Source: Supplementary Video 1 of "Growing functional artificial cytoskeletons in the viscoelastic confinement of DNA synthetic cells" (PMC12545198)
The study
The authors build cell-free, all-DNA synthetic cells (SCs): droplets with a core of long adenine-rich single-stranded DNA inside a permeable thymine-rich DNA shell. DNA tiles bind to short "barcode" sequences in the core and can assemble there into DNA nanotubes, used as a mimic of a cytoskeleton. The authors test how the viscoelastic interior affects this assembly. No living cells are in this movie.

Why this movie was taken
It is part of the tests of temperature. Nanotubes were first grown inside SCs at 25 °C, and the SCs were then placed at 20 °C (left panel) or 30 °C (right panel) and filmed. Green is fluorescence from the labelled DNA tiles (probably Atto488; the dye is not stated for this movie). The SC shell is not shown in a separate colour. Imaging is probably confocal. The printed clock runs from 00:00:00 to 01:00:00, that is 1 h; the frame interval is not stated. Scale bars 10 µm.

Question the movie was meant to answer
How does the already formed nanotube structure inside an SC behave over 1 h at each of the two temperatures?

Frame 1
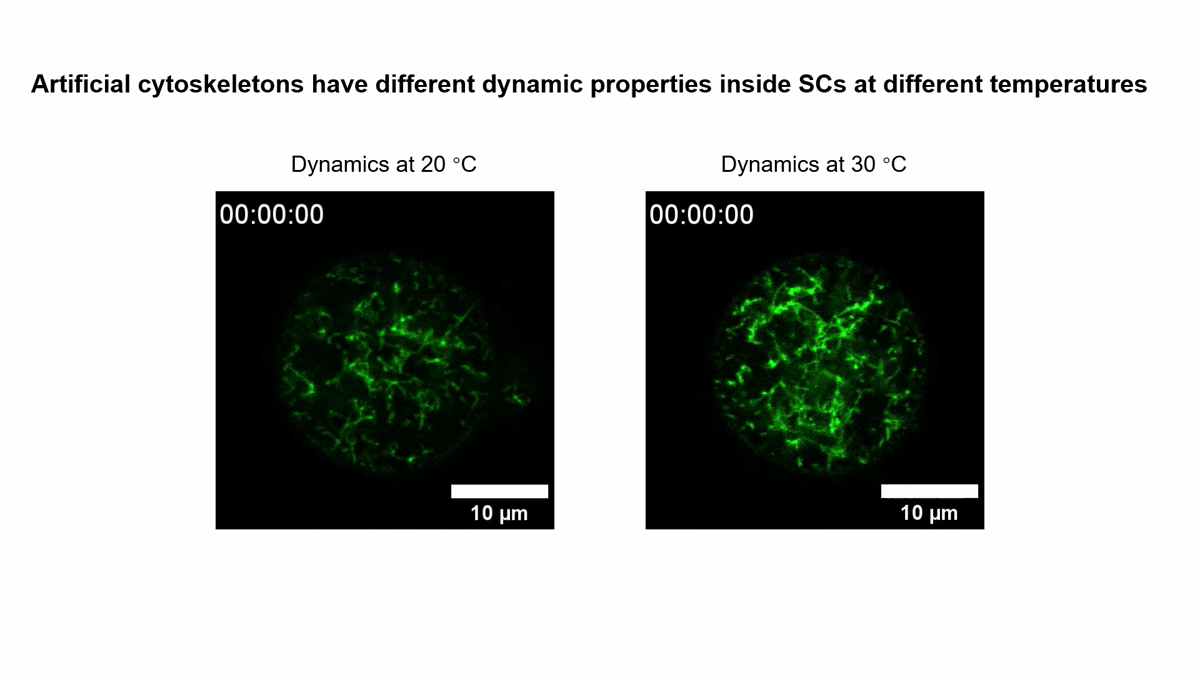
These synthetic cells hold an all-DNA stand-in for a cytoskeleton: tiles that join into nanotubes within a core of long adenine-rich single strands, behind a permeable thymine-rich shell. Tiles enter through the shell and bind barcode sequences in the core. In DNA tile systems generally, short sticky ends link neighbouring tiles into a tube, and warming shortens the life of those bonds. Warming probably also loosens barcode binding and softens the entangled core, so the shift from 25 °C to 20 or 30 °C tests whether a finished network stays locked in place or can move, rearrange or come apart.

At time zero both cells already hold assembled nanotubes: the tile label is concentrated in short, bent, partly joined filaments spread through a round interior roughly 22 µm across, with tile-poor gaps between them. The kinks and thick junctions suggest tubes bundled or held by the surrounding matrix, although the optics cannot separate a single tube from a bundle. The 30 °C cell has a brighter, more connected mesh and a haze in its centre that could be unassembled or barcode-bound tiles, or tubes out of focus. These are two different cells, so this starting contrast need not reflect temperature; each must be compared with itself.

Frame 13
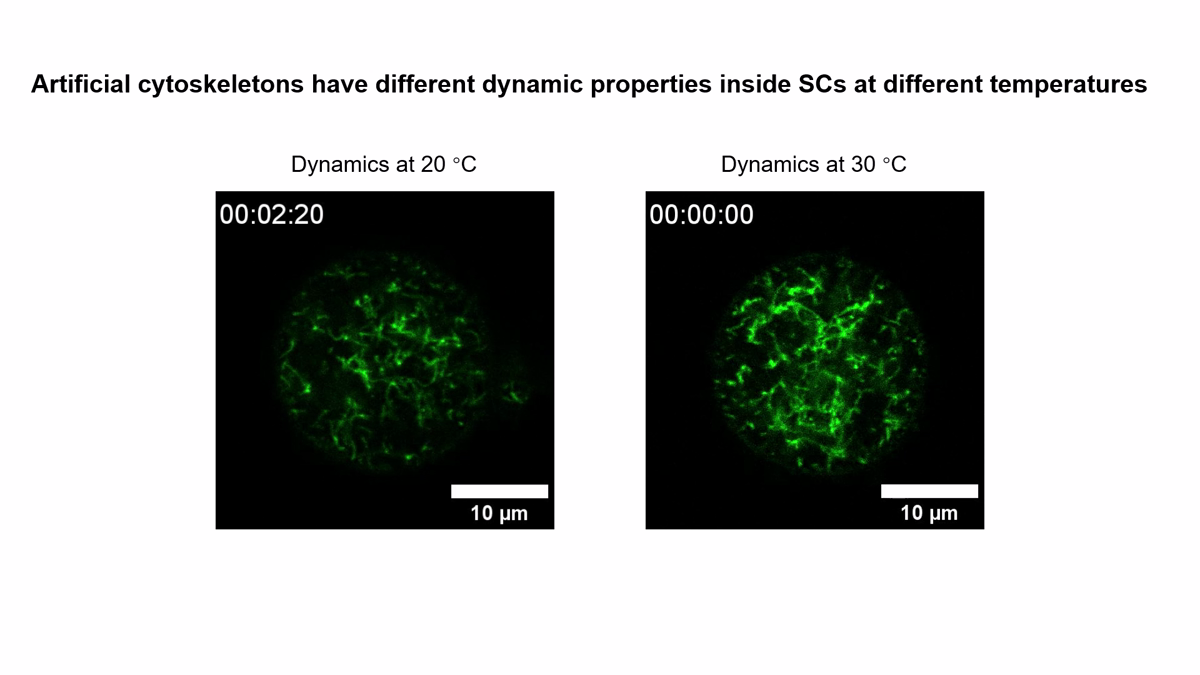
The nanotube network at 20 °C is flexible but held in place: individual tubes fluctuate within tens of seconds while the larger arrangement stays put. A straight tube in the upper right of this cell leaves view within 20 s, and the strands below the centre hang as one long bend at 1:20 but as shorter arches by 2:20. Meanwhile the kinked filament near the left edge, the bright central junctions and the large tile-poor gap on the left keep their places. The fast changes are probably thermal bending and tubes slipping in and out of the thin optical section, rather than tiles adding or leaving, because filament abundance and brightness show no steady trend. The persistent junctions suggest anchoring, perhaps through barcode binding, bundling or entanglement with core strands, which this movie cannot tell apart. So cooling by 5 °C has not frozen the tubes.

The 30 °C cell is still displayed at time zero, so its stillness is not a result and no comparison is possible yet.

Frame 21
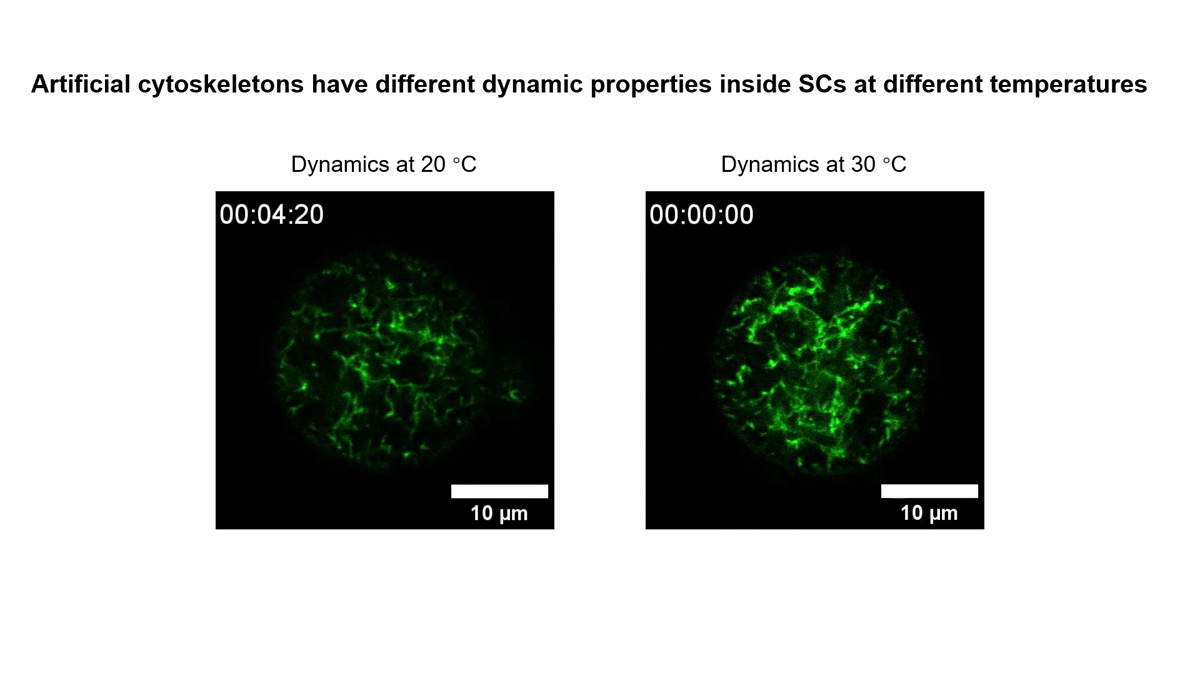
At 20 °C the nanotubes keep bending and shifting locally, but the network neither grows nor comes apart over these two minutes. Below and to the right of the centre, a bent tube becomes clear by 3:40 and can still be followed at 4:20 with a changed curve, while a tile-poor gap above it becomes more distinct. Its gradual change in shape fits a flexible tube bending in a soft matrix, although part of its appearance could be movement into the optical section. The kinked filament at the left edge and the central junctions remain recognisable, so strands move between persistent points rather than the whole core flowing. This supports the idea of local anchoring or entanglement, without showing which holds them. Tile exchange at steady tube length would go unseen here.

The 30 °C cell is still shown at time zero, so it adds no evidence.

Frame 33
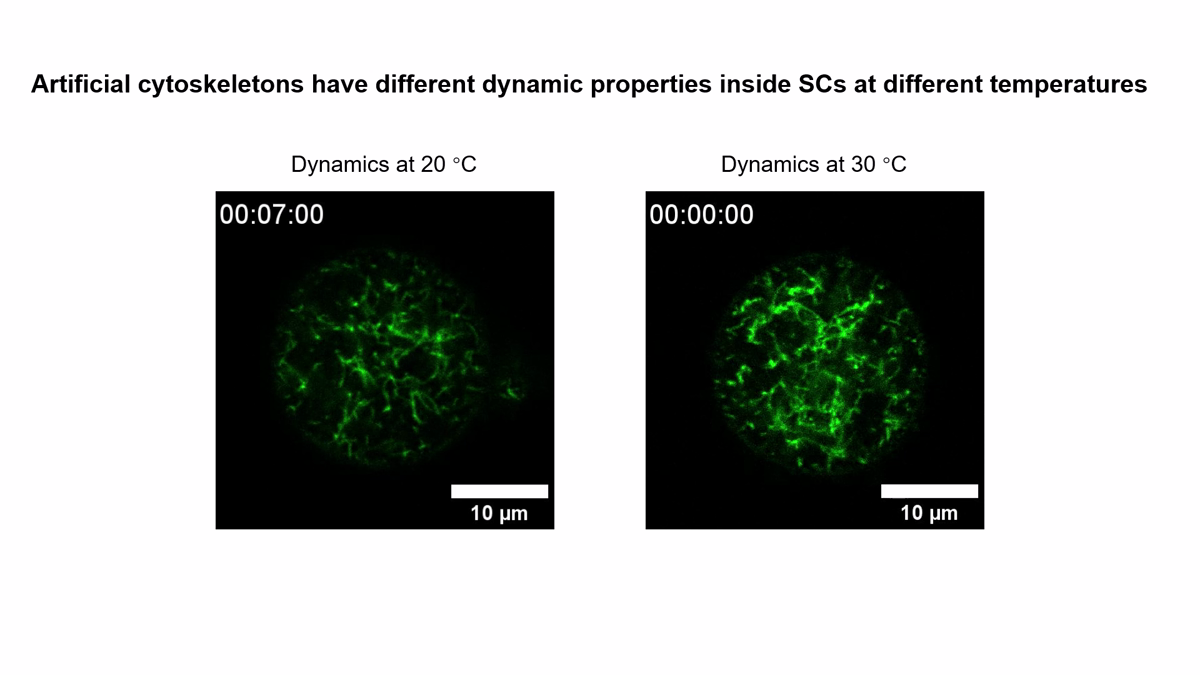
The 20 °C network keeps fluctuating around a stable layout, and some of the motion now looks reversible, as expected for tubes confined by an elastic surrounding. A long thin tube left of the upper junctions is indistinct at 5:00 and 5:40, then visible again along nearly the same line at 6:20. Tubes near the upper left rim form a clear arc at 5:40 that is gone by 6:20, too fast and isolated to suggest growth and loss; it probably swung through the optical section. The central junctions, the lower-left bundle and the tile-poor gap right of centre persist to 7:00, which favours tethered or caged strands over freely wandering ones, with no net assembly or breakdown evident. The whole cell has meanwhile drifted by about 0.7 µm, carrying its network along as one piece.

A small tile-labelled cluster just outside the cell drifts by a similar distance in the same direction while its strands shift. Tiles therefore probably assembled or lodged outside this core too, and the cluster may be attached to the cell. The 30 °C cell remains at time zero.

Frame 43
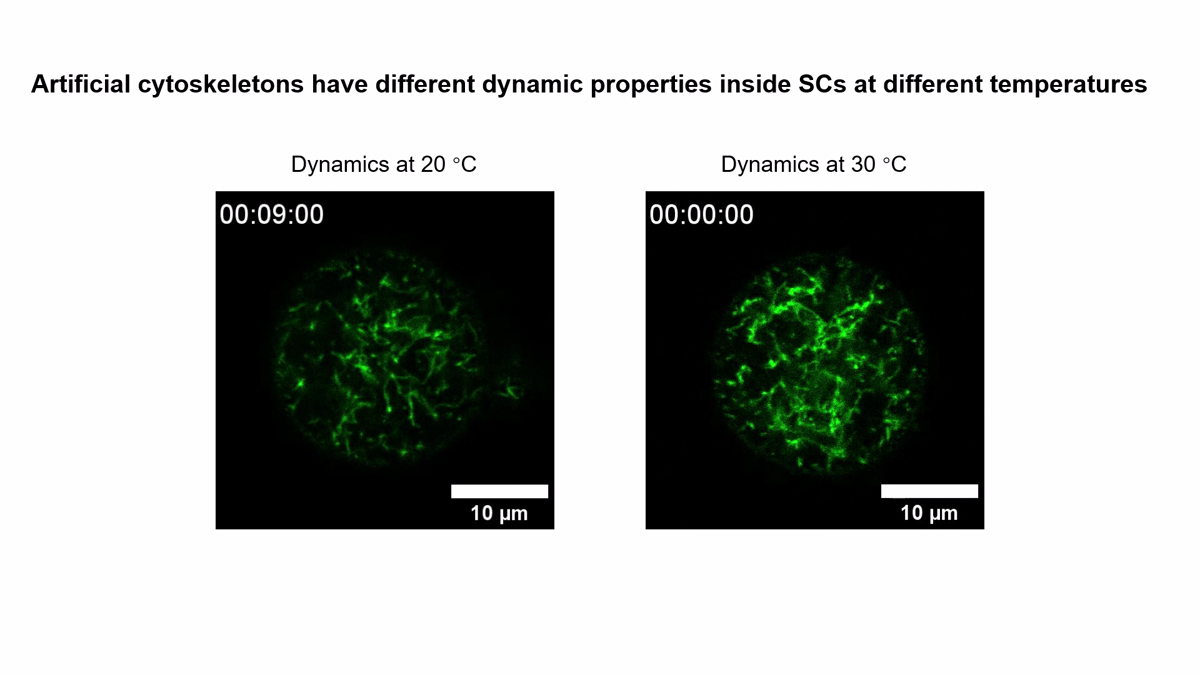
At 20 °C the nanotubes still bend within a retained scaffold, with no sign of net growth or loss. The long, nearly straight tube crossing the upper part of the core is clear at 7:00 and 7:20, breaks up in view by 7:40, and is not distinct from 8:20 to 9:00. This is probably the strand that faded and reappeared earlier, so it has more likely bent or tilted out of the optical section than come apart, though severing cannot be excluded. Below the centre, one tube forms a tight hairpin at 8:40 that has opened or shifted by 9:00, so segments only a few micrometres long can change curvature within 20 s.

The central junction, the left-edge filament and the lower-left bundle stay in place, which suggests that the core restrains the network at its junctions while free stretches fluctuate. That is how a soft viscoelastic matrix should act, but barcode tethers would look the same. The 30 °C cell remains at time zero.

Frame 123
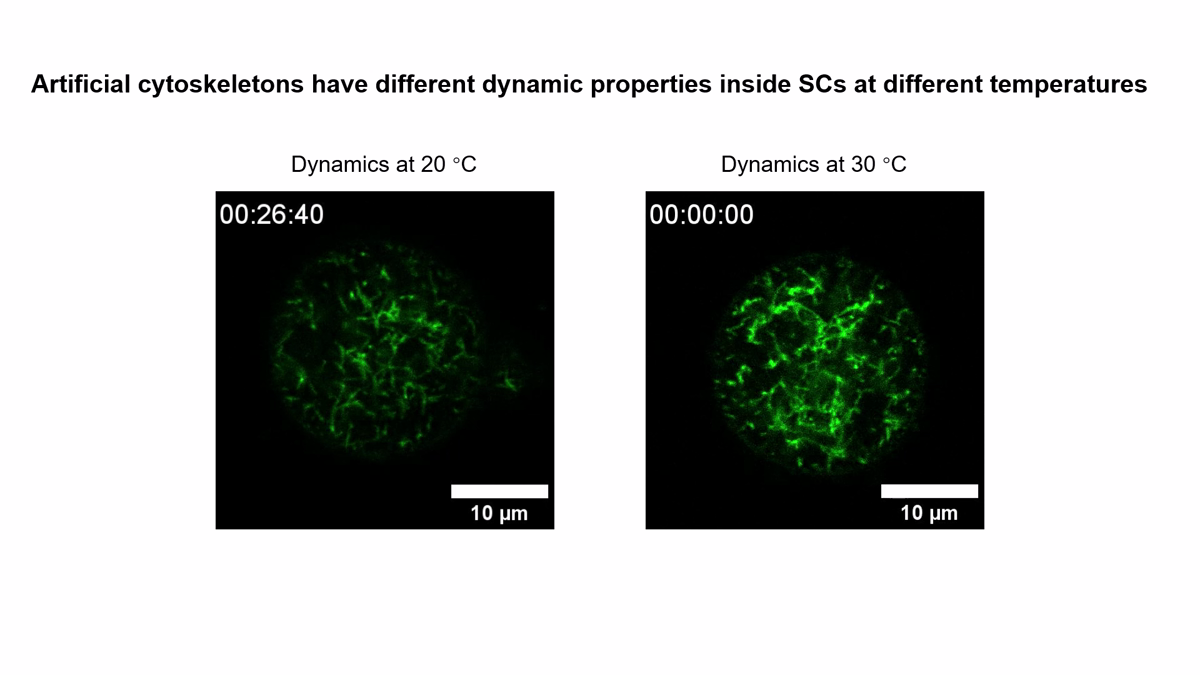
Over nearly 18 minutes at 20 °C, the network keeps its coarse layout while the strands within it bend, so local fluctuations have not added up to large-scale flow or collapse. The left-edge filament, the central junction, the dense upper-right mesh and the tile-poor gap on the left hold their relative places at 26:40, as does the cluster outside the cell. The lower-left bundle also stays, changing its outline. Even a single structure can last: a tube bent into an inverted V below the centre, present at 9:00, is seen again at 12:20, 17:20, 21:40 and 25:40 with changed arms, and only by 26:40 is it hard to pick out. The cell as a whole has drifted about 1.5 µm from its starting place, and the network has moved with it.

Probably free segments bend, tilt and slide past core strands while entangled or tethered regions relax much more slowly. The core thus carries the tubes as a soft solid would on this time scale, rather than letting them flow past. Tubes still fill the core, with no clear coarsening or net loss; slight dimming could be bleaching or focus drift. Balanced joining and breaking of tubes also remains possible. The 30 °C cell is still at time zero.

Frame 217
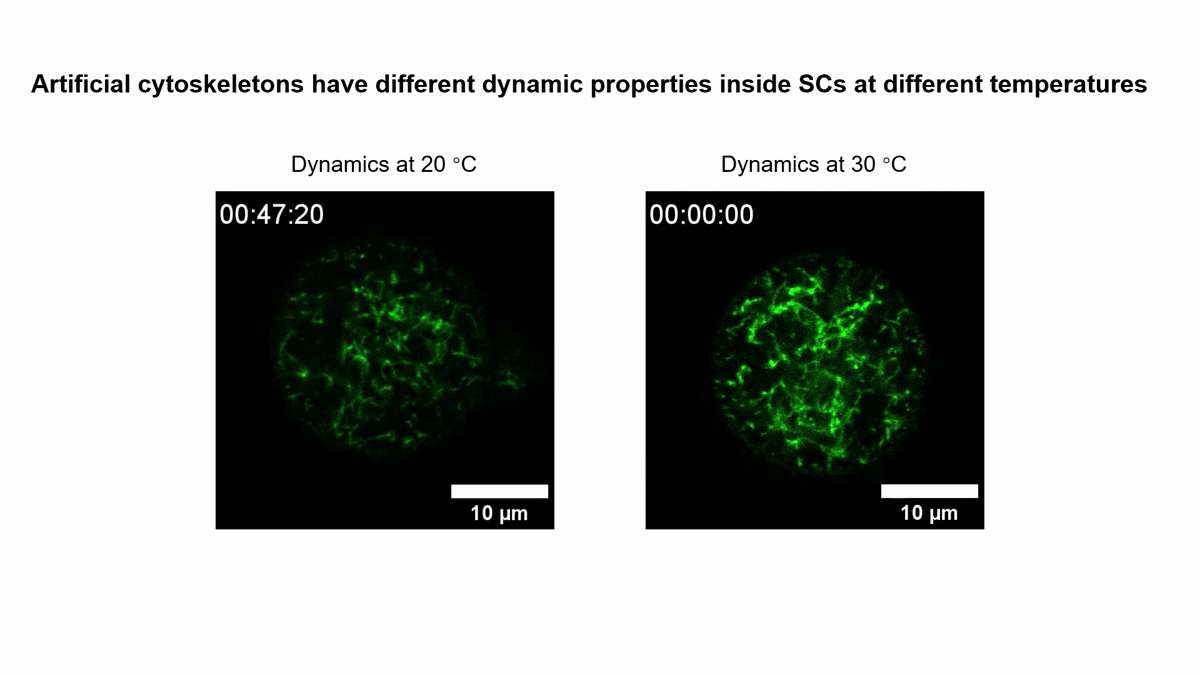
Up to 47 minutes at 20 °C, the nanotubes keep reshuffling locally without any clear net assembly, coarsening or collapse. The dense mesh just above and right of the centre, the tile-poor gap on the left, the curved filament at the left edge and the cluster outside the cell are all still recognisable, while most strands between them have new curves and orientations. The lower-left bundle shows both sides of this behaviour: it keeps its site throughout, while its tubes bend into a hook at 44:00 and a loop-like outline by 44:20 to 45:00.

This pattern suits strands that explore small spaces while the surrounding core, tethers or entanglements preserve the coarse layout. Balanced breaking and rejoining would be hard to distinguish from this. The slightly fainter tile signal is not clear evidence of tube loss, because bleaching or focus could cause it. The 30 °C cell is still at time zero.

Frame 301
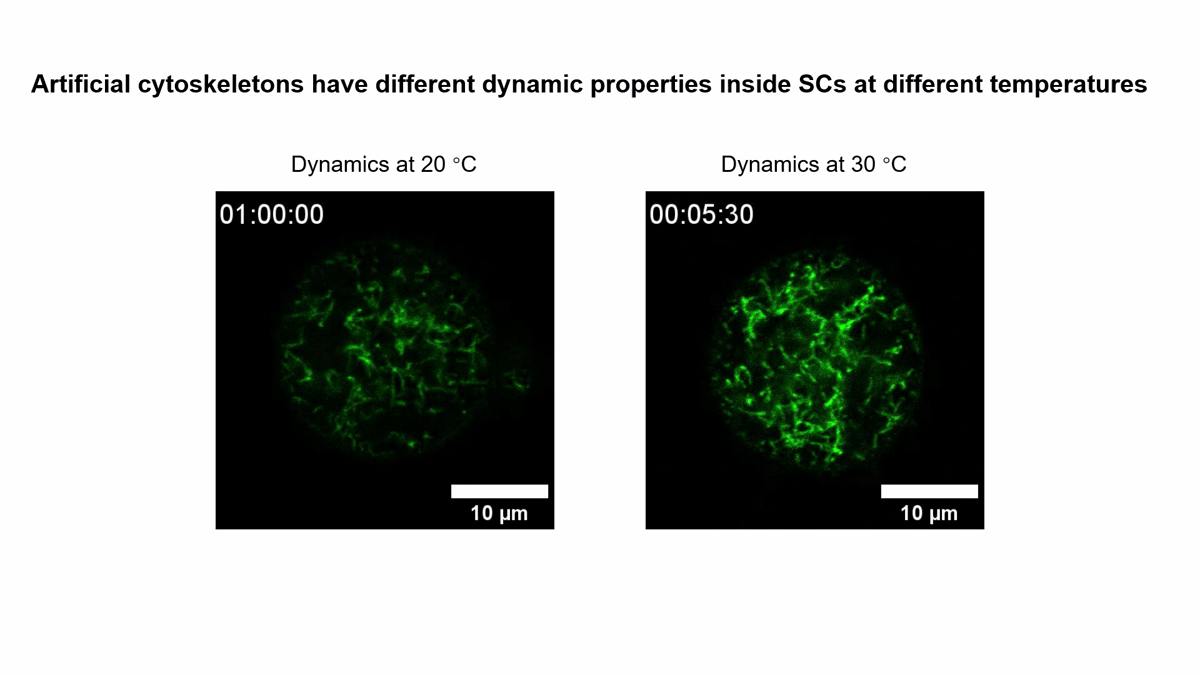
Over its full hour at 20 °C, the nanotube network stays assembled and fluctuates within a recognisable coarse layout. At 60 min the left-edge filament, the gap on the left and the outside cluster remain, though the label is about 12% dimmer than at the start.

The 30 °C cell now starts to play, and its nanotubes also persist: bent, branched strands fill the core through 5:30 with no obvious net loss. The starting layout fades over the first two minutes, and a second pattern, with a looped cluster below the centre, then largely holds from about 1:30 to 4:10. By 5:30 much of the starting layout is back, including the upper-right branch, the short bent strand near the left edge and the lower-right gap, with altered fine detail.

Tubes that had come apart would be unlikely to rebuild that layout. More probably the optical section moved to another depth, or the core rotated, and then came back, while strands bent locally. The large early changes are therefore not yet evidence of faster remodelling at 30 °C, though greater thermal motion remains plausible.

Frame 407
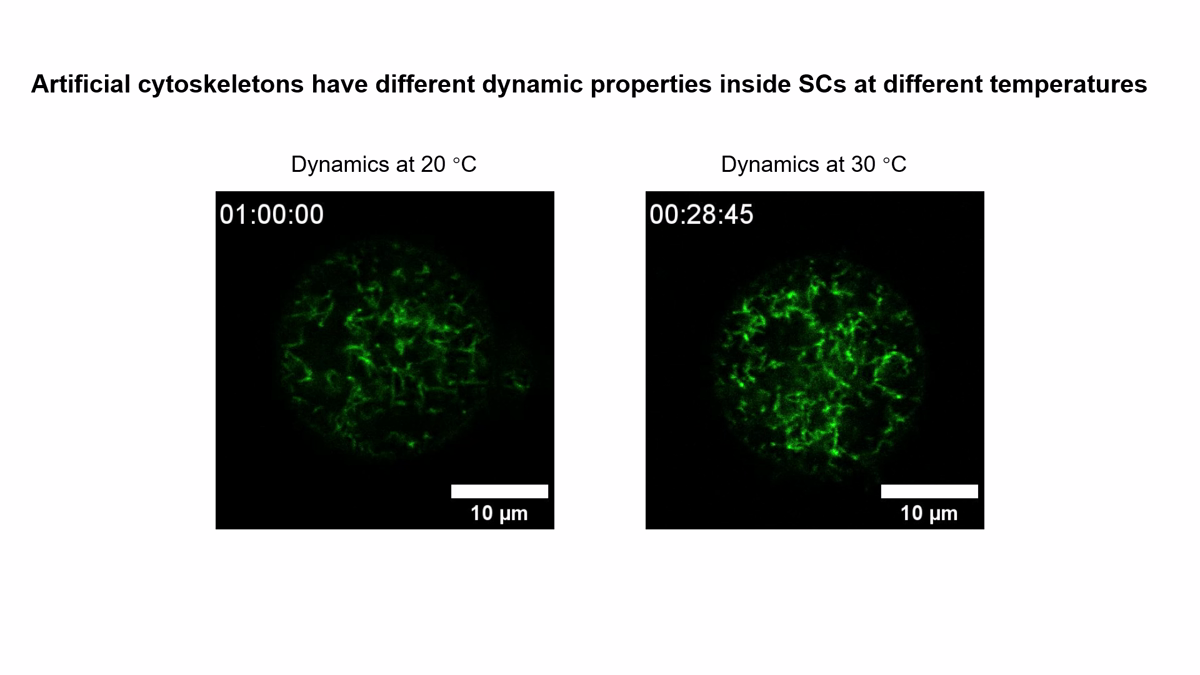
At 30 °C the nanotube network is still assembled after almost 29 minutes: bent, branched tubes fill the core, with no clear collapse. The cell alternates between two views about every 9–10 minutes, a wider outline of about 23 µm (near 13 and 22 min) and a narrower one of about 22 µm (near 8, 17 and 26 min). The two views show different strands, yet each regains much of its own layout a cycle later, and elements of the 5:30 pattern recur on the way between them.

The optical section is therefore probably moving back and forth by a few micrometres through one lasting network. Swelling and shrinking of the core would rescale the same strands, and repeated melting would hardly rebuild the same layout. Depth shifts are also likelier than the rotation I suggested earlier.

Finer parts do change between returns. At 28:45 the dense lower-central bundle and the tile-poor gap beside it remain recognisable from 5:30, while the short bent strand near the left edge is no longer distinct and a curved strand stands out at the right; free segments have probably bent and slid. Within one wide view a small loop persists from 21:45 to 23:05, so tubes are not melting within a minute. Faster remodelling than at 20 °C remains possible but unproven. The 20 °C cell is held at 60 minutes.

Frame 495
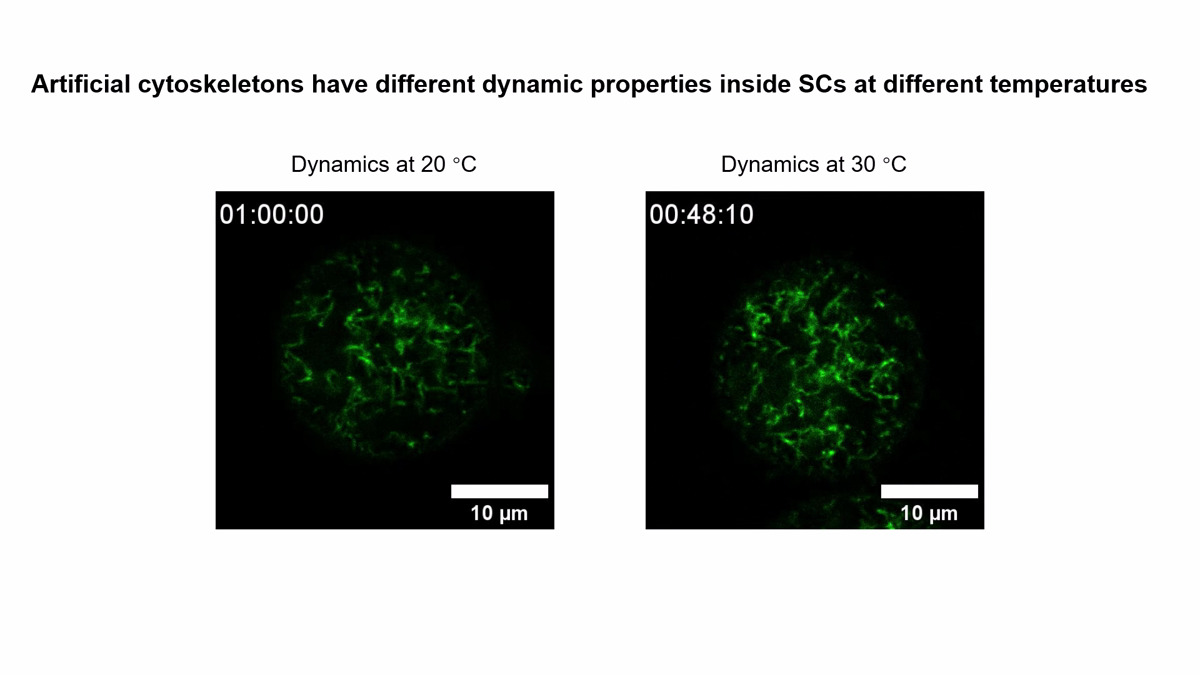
At 30 °C the nanotubes remain assembled for 48 minutes: distinct bent and branched strands still span the core, without obvious collapse or net melting. The two views keep alternating, wide near 31 and 41 min and narrow near 35 and 46 min, and each again resembles its own previous appearance more than the other. When views at similar depth are compared one cycle apart, the coarse layout is kept nearly as well as in the 20 °C cell over the same span. Finer strands do differ: at 48:10, between the two views, the dense lower-central bundle and the curved strand at the right seen at 28:45 are no longer distinct, and separate strands cross those regions. Tubes have probably bent and slid, and some may have broken and rejoined, but an imperfect depth match contributes.

The network is therefore caged at 30 °C too, at least on the scale of its larger clusters. The recurring view changes exaggerate how much it seems to move, so they cannot be read as faster nanotube dynamics.

A second tile-labelled cell begins to show at the lower border at about 47 min. Earlier passes through the same depths showed no such cell, so it has probably drifted in. The main cell is not steadily rolling, because its views return in the same orientation. The 20 °C cell remains held at 60 minutes.

